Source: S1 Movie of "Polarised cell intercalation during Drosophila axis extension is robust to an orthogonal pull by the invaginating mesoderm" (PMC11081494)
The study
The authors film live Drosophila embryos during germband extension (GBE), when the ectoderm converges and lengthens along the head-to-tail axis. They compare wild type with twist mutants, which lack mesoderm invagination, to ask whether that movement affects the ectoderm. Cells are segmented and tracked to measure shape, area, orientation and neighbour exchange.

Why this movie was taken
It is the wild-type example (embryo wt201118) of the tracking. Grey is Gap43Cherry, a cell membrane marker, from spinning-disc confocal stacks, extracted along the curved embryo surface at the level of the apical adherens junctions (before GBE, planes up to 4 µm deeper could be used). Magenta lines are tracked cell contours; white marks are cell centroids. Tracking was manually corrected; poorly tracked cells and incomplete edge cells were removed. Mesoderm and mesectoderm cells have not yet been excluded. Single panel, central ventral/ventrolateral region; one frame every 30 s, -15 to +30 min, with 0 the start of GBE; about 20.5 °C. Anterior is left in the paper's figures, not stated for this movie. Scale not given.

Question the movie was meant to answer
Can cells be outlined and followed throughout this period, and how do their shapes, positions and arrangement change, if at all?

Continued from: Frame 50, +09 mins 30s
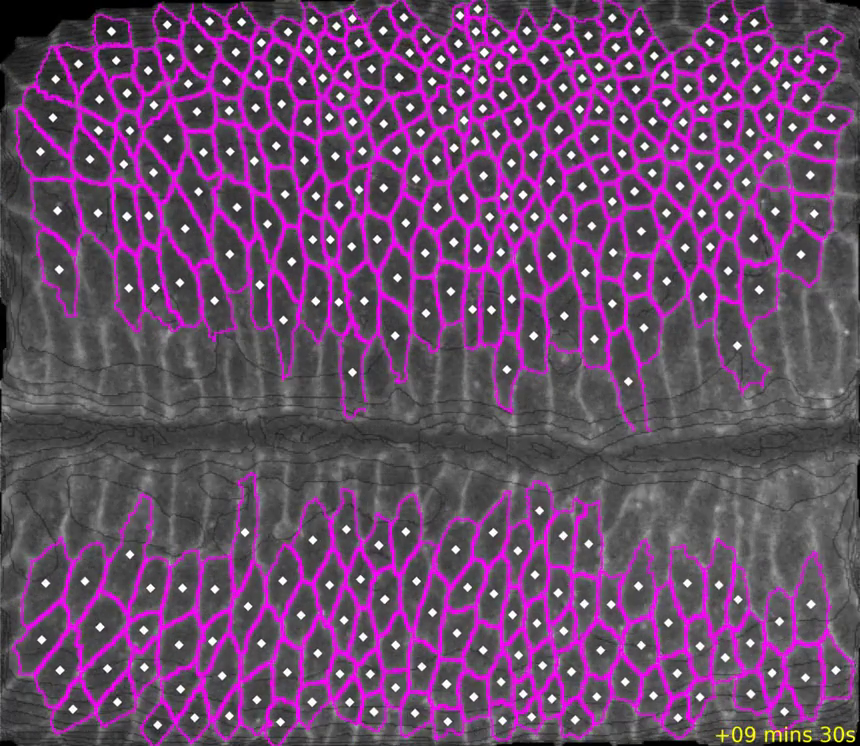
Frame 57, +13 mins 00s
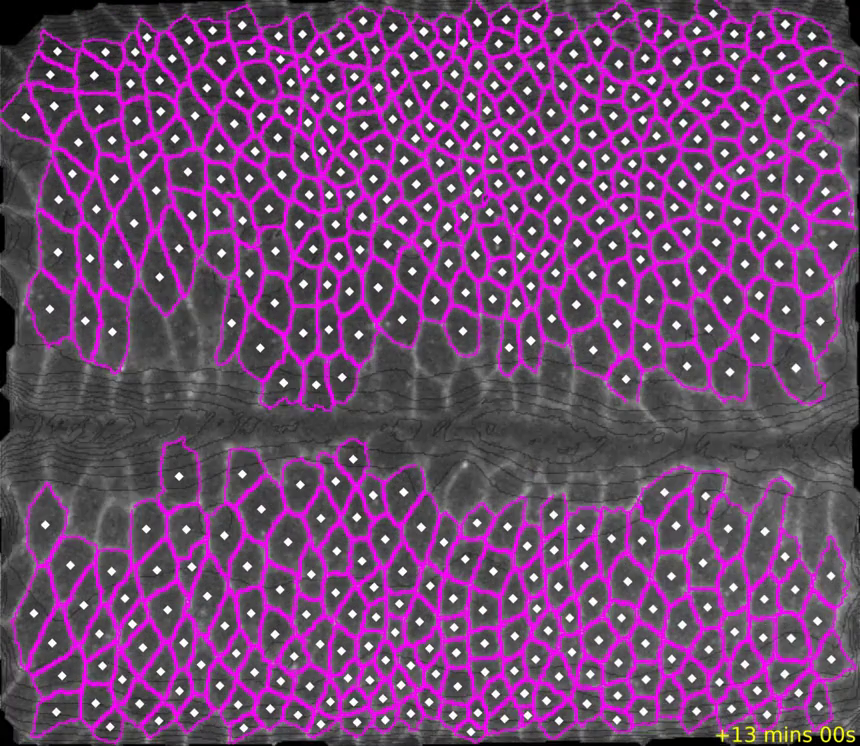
The ectoderm has shifted from being stretched by the mesoderm to extending along its own axis. The front rows shorten from long strips into rounder cells; one long-tailed cell at the wider-side lip becomes squat while barely moving along the axis. This fits tension easing as the mesoderm finishes going inside. The wider-side front rows stay about twice as long across as along at the end where the membrane fan had converged, so release is uneven.

Both flanks still advance on the midline. The sampled trough remains as a smooth dim band, but in the same embryo's myosin channel cells from the two sides already face each other across a closed line in the middle, leaving slits only near the ends. The band is therefore probably a shallow groove. Compact cells now traceable at its lips are probably mesectoderm.

Axial lengthening is now clear: the ectoderm gains about 11% in length and loses about 13 to 15% in width in 3.5 min. Cells at the end away from the fan move outward by nearly two cell widths, those at the fan end about one width the other way, and those between little. On the wider side, cells widening along the axis supply much of this. Intercalation has also begun: about ten pairs of neighbours along the axis separate completely while cells above and below them come into contact.

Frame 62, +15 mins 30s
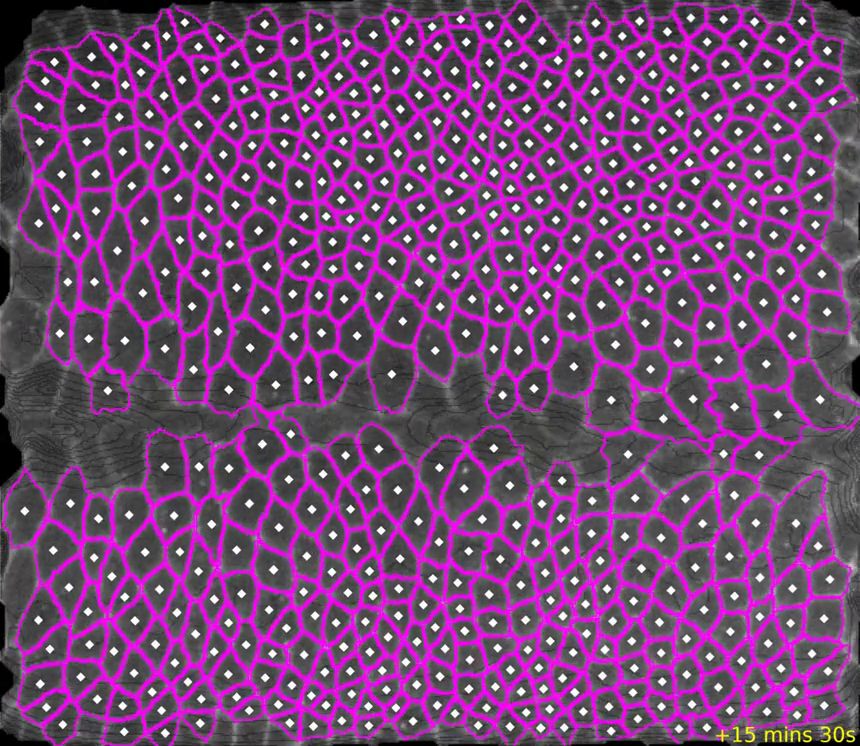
The groove left over the mesoderm is filling in, and the two flanks start to meet at the midline in the sampled layer. The trough narrows, then tracked cells from opposite sides abut along a stretch near one end by +15.5 min, with a smaller contact near the middle of the other half. Several of these cells become traceable only in the last 30 s, so surfacing of the lip cells contributes as well as their advance. The slit had already closed at the surface in the same embryo's myosin channel, lastly at the ends around +13 to +14.5 min, which favours surfacing. They are probably mesectoderm, one row per side that meets at the midline once the mesoderm is inside (PMC2736940). The rest of the trough is shallower, with fewer depth seams.

Where the flanks meet, the front cells are large and rounded, while on the wider side at the opposite end they remain nearly twice as long across as along, so tension release is still uneven.

Axial lengthening continues at about 3% per minute. Cells at the end that closed first move outward by more than a cell width, those at the opposite end about half a width the other way. Ectodermal cells on average widen only about 1 to 2% along the axis while the tissue gains 7 to 9%, so rearrangement now carries most of the extension; a few complete swaps can be followed.

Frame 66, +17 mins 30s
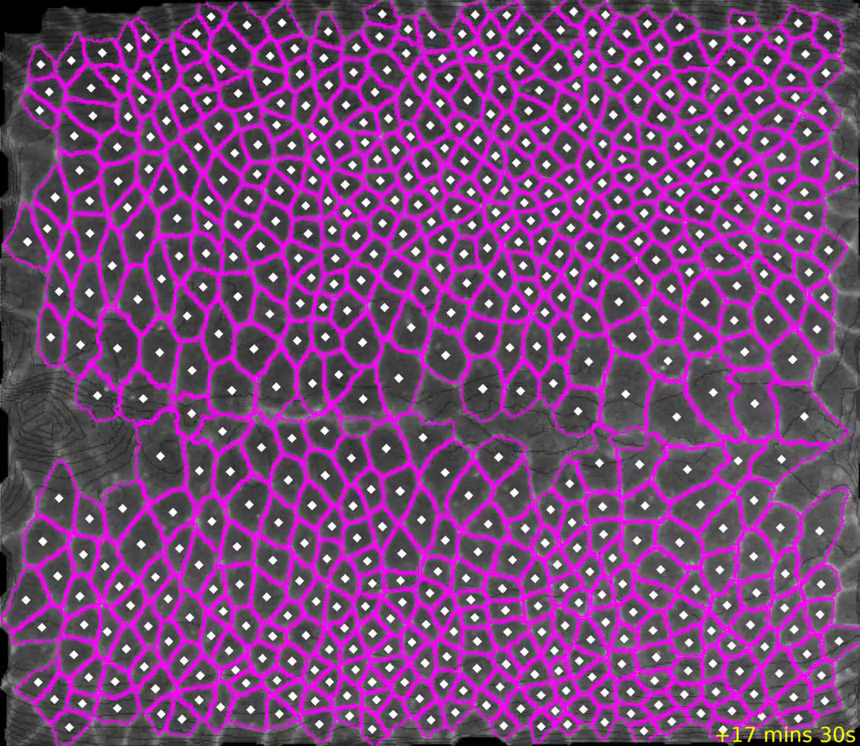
The midline seam is now completing over the internalised mesoderm, as the two small contacts grow into long stretches. In one half of the view, a nearly continuous run of cells meets from opposite sides, with much of that contact appearing between about +16.5 and +17 min; near the other end, the existing contact fills in. One gap remains between these stretches, and another at the far end, where nested depth seams still mark a pit.

Cells just behind the lips barely advance. Much of the gap instead fills with newly traceable cells, so lip cells, probably mesectoderm, seem to be rising into the sampled layer. They meet along a fairly straight boundary with no clear mixing across it; the same embryo's myosin channel shows a bright line along it. Many are large, perhaps from relaxation or flattening; none visibly divides.

The sheet keeps lengthening, by about 4 to 5% in 2 min. Cells at the end away from the pit move outward by about a cell width, those in the middle by about a third, and those beside the pit slip slightly the opposite way. Ectodermal cells themselves hardly widen along the axis, so intercalation probably supplies most of this, although completed swaps are rare in so short a time. Wider-side front cells near the open pit stay somewhat stretched but are shortening.

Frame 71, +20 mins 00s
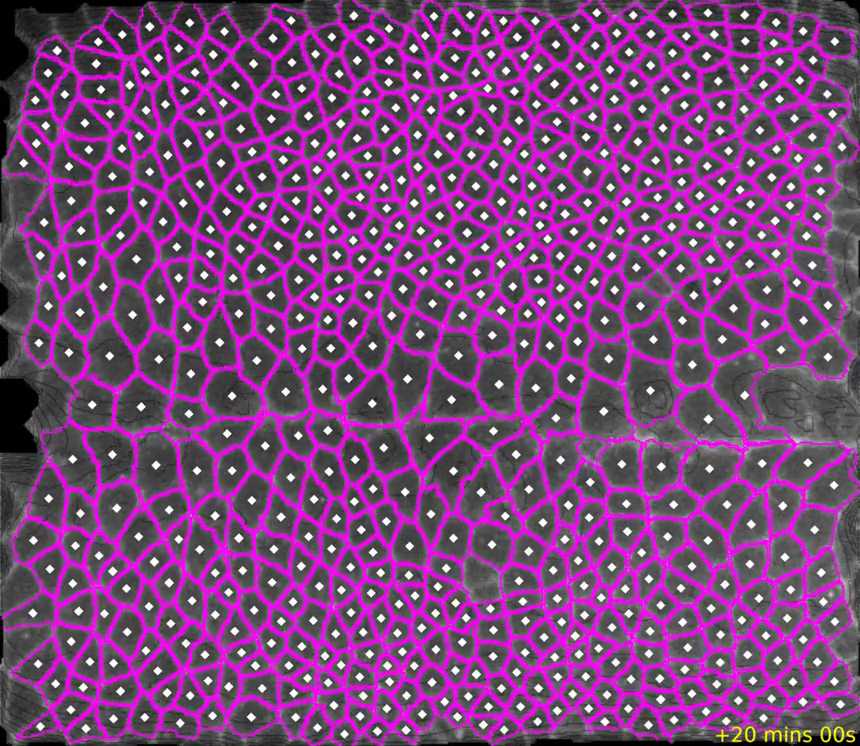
The two flanks are now continuous along nearly the whole visible midline, with the mesoderm covered. The middle gap fills with tracked cells by about +19 min. The pit at the far end then gives way to tracked cells, and only traces of depth seams remain at the edge. The probable mesectoderm cells keep a largely straight boundary between the two sides, with no clear mixing.

In the other half of the view, several very large cells beside the seam develop concentric depth seams within single outlines, first in one, later in others. Their apices have probably become curved, and the tracker loses some of them. They may be rounding for mitosis, since mesectoderm is among the first ectodermal domains to divide after gastrulation (PMC11165716), but no cleavage is visible.

Axial extension continues, about 6% in 2.5 min: cells in this half move outward by about one typical cell width, middle cells by less than half of that, and the end where the pit closed hardly moves. The average ectodermal cell does not widen along the axis, so rearrangement carries the lengthening; a few complete swaps are visible, each separating neighbours along the axis. Former front cells near the closed pit are shorter, consistent with tension release.

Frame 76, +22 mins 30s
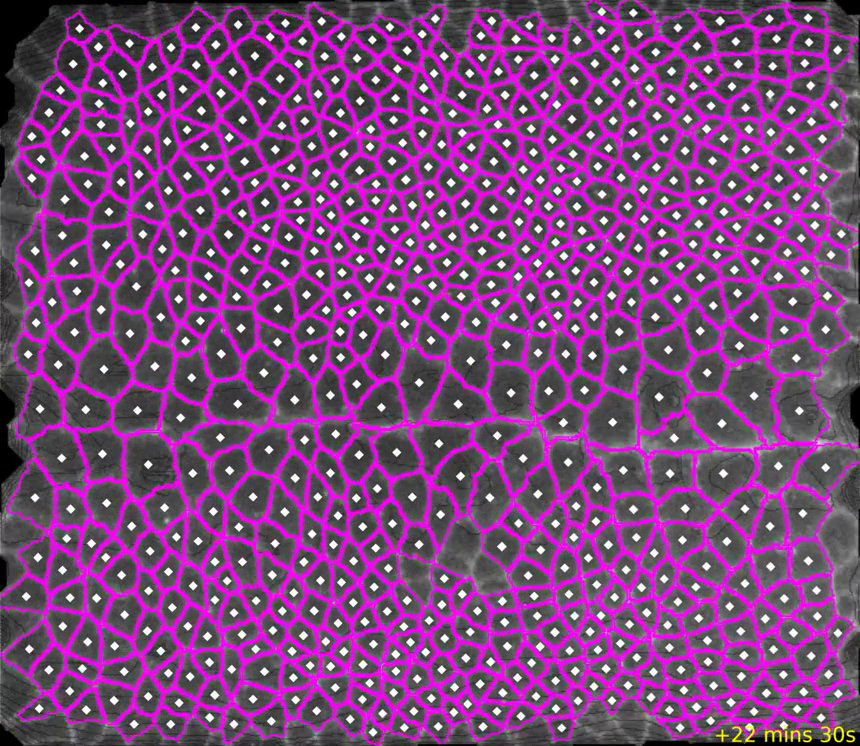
The ectoderm is now converging and lengthening together, with the mesoderm's pull largely gone. On the wider side, lateral cells move one to one and a half small-cell diameters toward the midline, most near the end where the pit closed, while cells nearest the seam move much less. The rows between are therefore compressed across the axis. Along the axis, cells beside the seam at the end away from the pit move outward by about a third of a large-cell width, those at the pit end slightly the other way. The tissue gains about 4% in length while its cells become slightly narrower along the axis, so neighbour exchange must carry the lengthening. Eight complete swaps can be followed, each parting neighbours along the axis and joining cells from the two sides.

The midline is now a nearly continuous, fairly straight seam between the probable mesectoderm rows. At the end away from the closed pit, most depth seams fade and large cells become traceable again. One gains a jagged internal boundary; the same embryo's myosin channel already shows a junction there at about +20.5 min, so retracing of two existing cells is likelier than a division. A new patch with seams appears beside the midline at the formerly pitted end, and two hazy cells on the narrower side leave tracking, perhaps because their apices are rounding.

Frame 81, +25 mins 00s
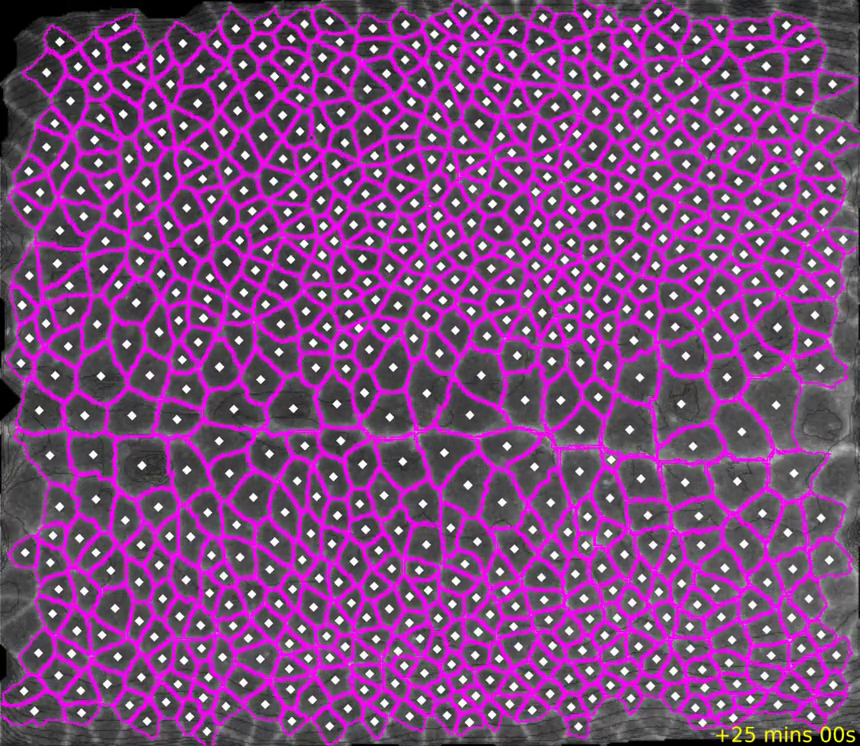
The ectoderm keeps converging and extending, now from both sides of the closed seam. On the wider side, lateral cells approach the midline by one to one and a half small-cell diameters, most near the end where the pit had closed, while cells beside the seam move much less. Narrower-side cells near that end edge the opposite way as the midline drifts toward them, so part of this approach cannot be roll. Along the axis, midline-adjacent cells at the two ends separate by about two-thirds of a large-cell width, most of it at the end away from the former pit. The tissue gains about 5% in length without its cells widening along the axis, and several complete neighbour exchanges can be followed, nearly all parting neighbours along the axis. Intercalation therefore carries this extension.

The probable mesectoderm stays aligned along the seam, and a small cell becomes traceable there. Several large cells develop depth seams, drop out briefly, then return as single outlines, suggesting transient apical curvature without visible cleavage. The earlier jagged boundary becomes a smooth interface, favouring two real cells that were there before rather than a new division. The hazy narrower-side patch is tracked again, so no gap opened there.

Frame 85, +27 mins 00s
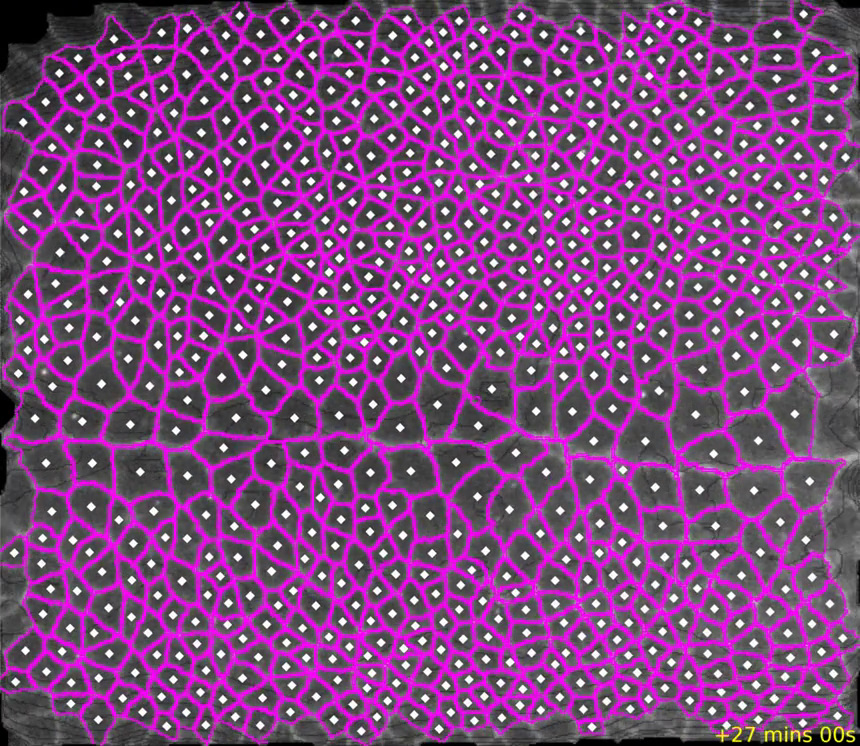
The ectoderm continues converging and lengthening, and the wider side narrows evenly along its length. Lateral cells there travel a little more than one small-cell diameter toward the midline, while the seam moves roughly a third as far in the same direction. Narrower-side lateral cells hardly follow that drift, so both sides still narrow. Cells along the seam near the two ends separate by about two-fifths of a large-cell width, and cells near the middle move by an intermediate amount, so lengthening is distributed rather than confined to an end. The tissue gains 3 to 4% in length while its cells stay the same width along the axis, and about seven complete neighbour exchanges can be followed, almost all parting neighbours along the axis; intercalation is doing the work.

The probable mesectoderm keeps its boundary, without clear mixing. Large cells on both sides lose their concentric depth seams by about +26.5 to +27 min, remaining single outlines, so their apices have probably flattened. This weakens the mitotic interpretation for those cells, since no cleavage follows.

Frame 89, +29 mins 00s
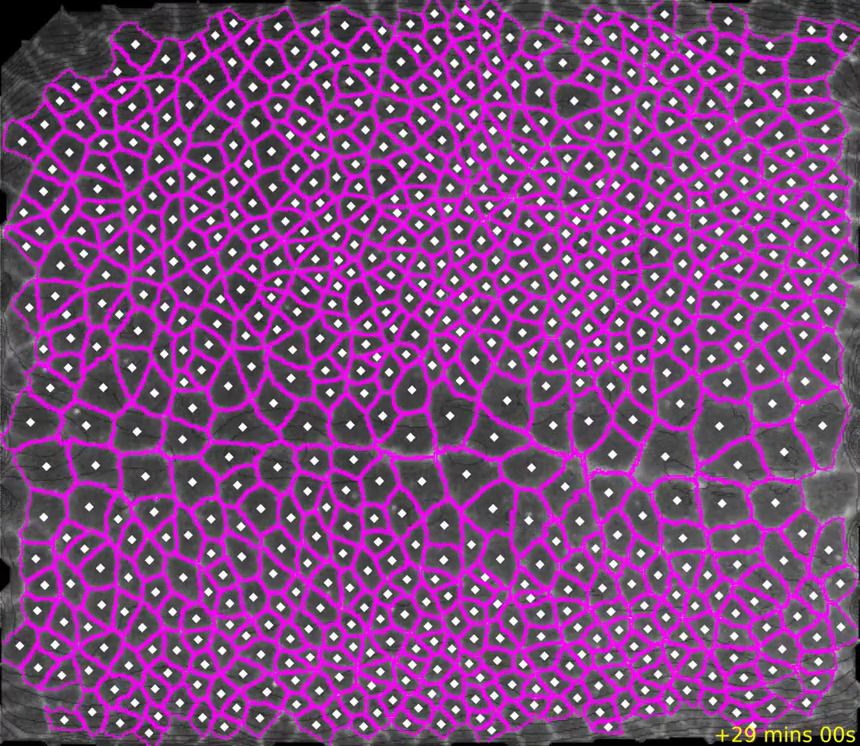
The ectoderm is still converging and extending, and lengthening remains graded along the axis rather than concentrated at an end. Cells beside the seam barely shift at the end where the pit had closed, move about a third of a large-cell width near the middle and a little over half a width outward at the opposite end. The tissue gains about 4% in length while its average cell widens by only about 1% along the axis.

On the wider side, lateral cells move about one small-cell diameter toward the midline all along the view, well beyond the seam's slight drift. Intercalation supplies most of this narrowing, and a few complete swaps can be followed in these two minutes.

The probable mesectoderm rows stay on their own sides of an unbroken seam. The small cell that had appeared at the seam is lost by +28 min, when a neighbour's outline reaches the seam. This could be a retrace or apical shrinkage. The last large seam cell at the end away from the former pit also leaves tracking, but its membrane persists, so no gap has opened.

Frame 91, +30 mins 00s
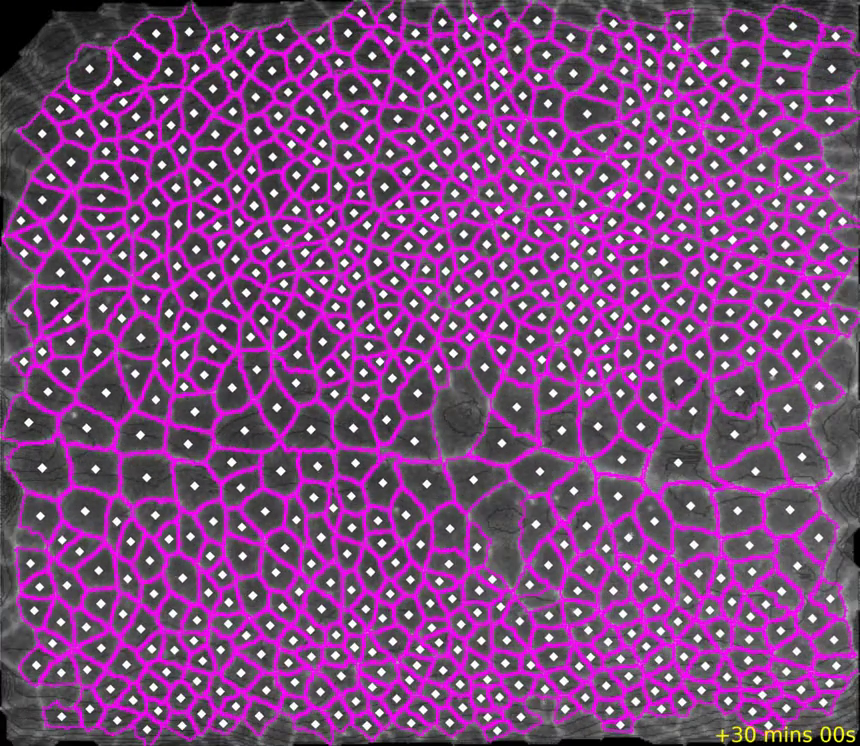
The ectoderm is still converging and extending as the movie ends, while a few large cells by the midline are changing apical shape. Seam cells barely shift at the end where the pit had closed, advance modestly near the middle and move about a third of a large-cell width outward at the opposite end, so lengthening remains graded. Many wider-side lateral cells approach the midline by about half a small-cell diameter, outpacing the seam's drift. A few neighbour exchanges complete even in this last minute, so intercalation is continuing.

One large wider-side seam cell, probably mesectoderm, develops concentric depth seams by +29.5 min, then rounds and drops from tracking. A cell just behind the seam on the narrower side, labelled as ectoderm in the same embryo, does the same and becomes untracked. Their apices are probably curving out of the sampled layer. Mitotic rounding is again possible, since mesectoderm is among the first domains to divide (PMC11165716), but earlier seamed cells flattened without cleavage, and the movie stops too soon to tell.

The midline stays continuous, with no clear mixing across it, and membranes around the untracked patches show that no gap has opened.

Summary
The ventral epithelium first folds its mesoderm inward, then its ectoderm converges and extends. At -15 min it is a nearly uniform sheet, most of it future mesoderm; visible ectoderm lies on the wider side only. From about -10.5 min, mesoderm apices shrink, first patchily and then, by -8.5 min, collectively, as apical myosin gathers there in the same embryo's myosin channel. Flanking cells stretch toward the midline, the marginal ones most, so strain fades with distance. Apices leave the sampled layer as the furrow deepens; in the myosin channel the slit shuts mid-length by about +9 min and at its ends by about +14.5 min. Stretch of the ectoderm nearest the mesoderm peaks at about +7.5 min, then falls as head-to-tail lengthening starts. Probable mesectoderm surfaces along a midline seam, nearly complete by +20 min. From +13 to +30 min the ectoderm lengthens about 1.4-fold and narrows to just over half, while its cells keep their width along the axis: neighbour exchange carries the extension.

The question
Partly. Well-exposed ectoderm, especially on the wider side, can be outlined throughout, but many individual tracks are not continuous: cells move in and out at the edges. Mesoderm and marginal cells are largely lost from -4.5 min until the flanks meet. Shapes and positions clearly change: near-isotropic at -15 min, increasingly stretched toward the midline to +7.5 min, then compact and joined across a seam by +20 min. Arrangement changes too. Very few exchanges occur before +5 min; from +13 to +30 min, 69 neighbour pairs lying along the axis separate completely while cells from either side come into contact. One twist example, without a ventral furrow in this period, supports the mesoderm's role: its ectodermal cells reach only about 1.1 to 1.2 times as long across as along, against about 1.6 here. That is one embryo each, and the twist tissue sampled is not identical.

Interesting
1. Ectodermal tension may release unevenly along the axis. Front cells shorten in most regions by about +13 to +15 min, but on the wider side near the last open pit they stay long until about +18 to +20 min. Closure may set local release; in the myosin channel the slit there is also among the last to shut. Other work found this stretch gone by 10 min and uniform along the axis (PMC4636290). Moderately sure. Test with laser ablation at matched positions, beside open and closed furrow.

2. By +20 min, apices beside the seam are three to four times larger than those of typical ectoderm, a gradient absent at -15 min. The large cells match those labelled mesoderm/mesectoderm in this embryo, so fate is one explanation; relaxation, flattening or lower contractility could produce it. The pattern is clear, but sampling depth and unrolling could affect areas. Test with 3D segmentation of cell volumes and a myosin reporter.

3. Large cells near the seam develop concentric depth seams (+20 to +30 min). Some flatten again without cleavage, so this may be transient apical doming; the last ones could be mitotic rounding, as mesectoderm divides early (PMC11165716). Low confidence in the cause. Test with a histone marker, a mesectoderm reporter and longer filming.

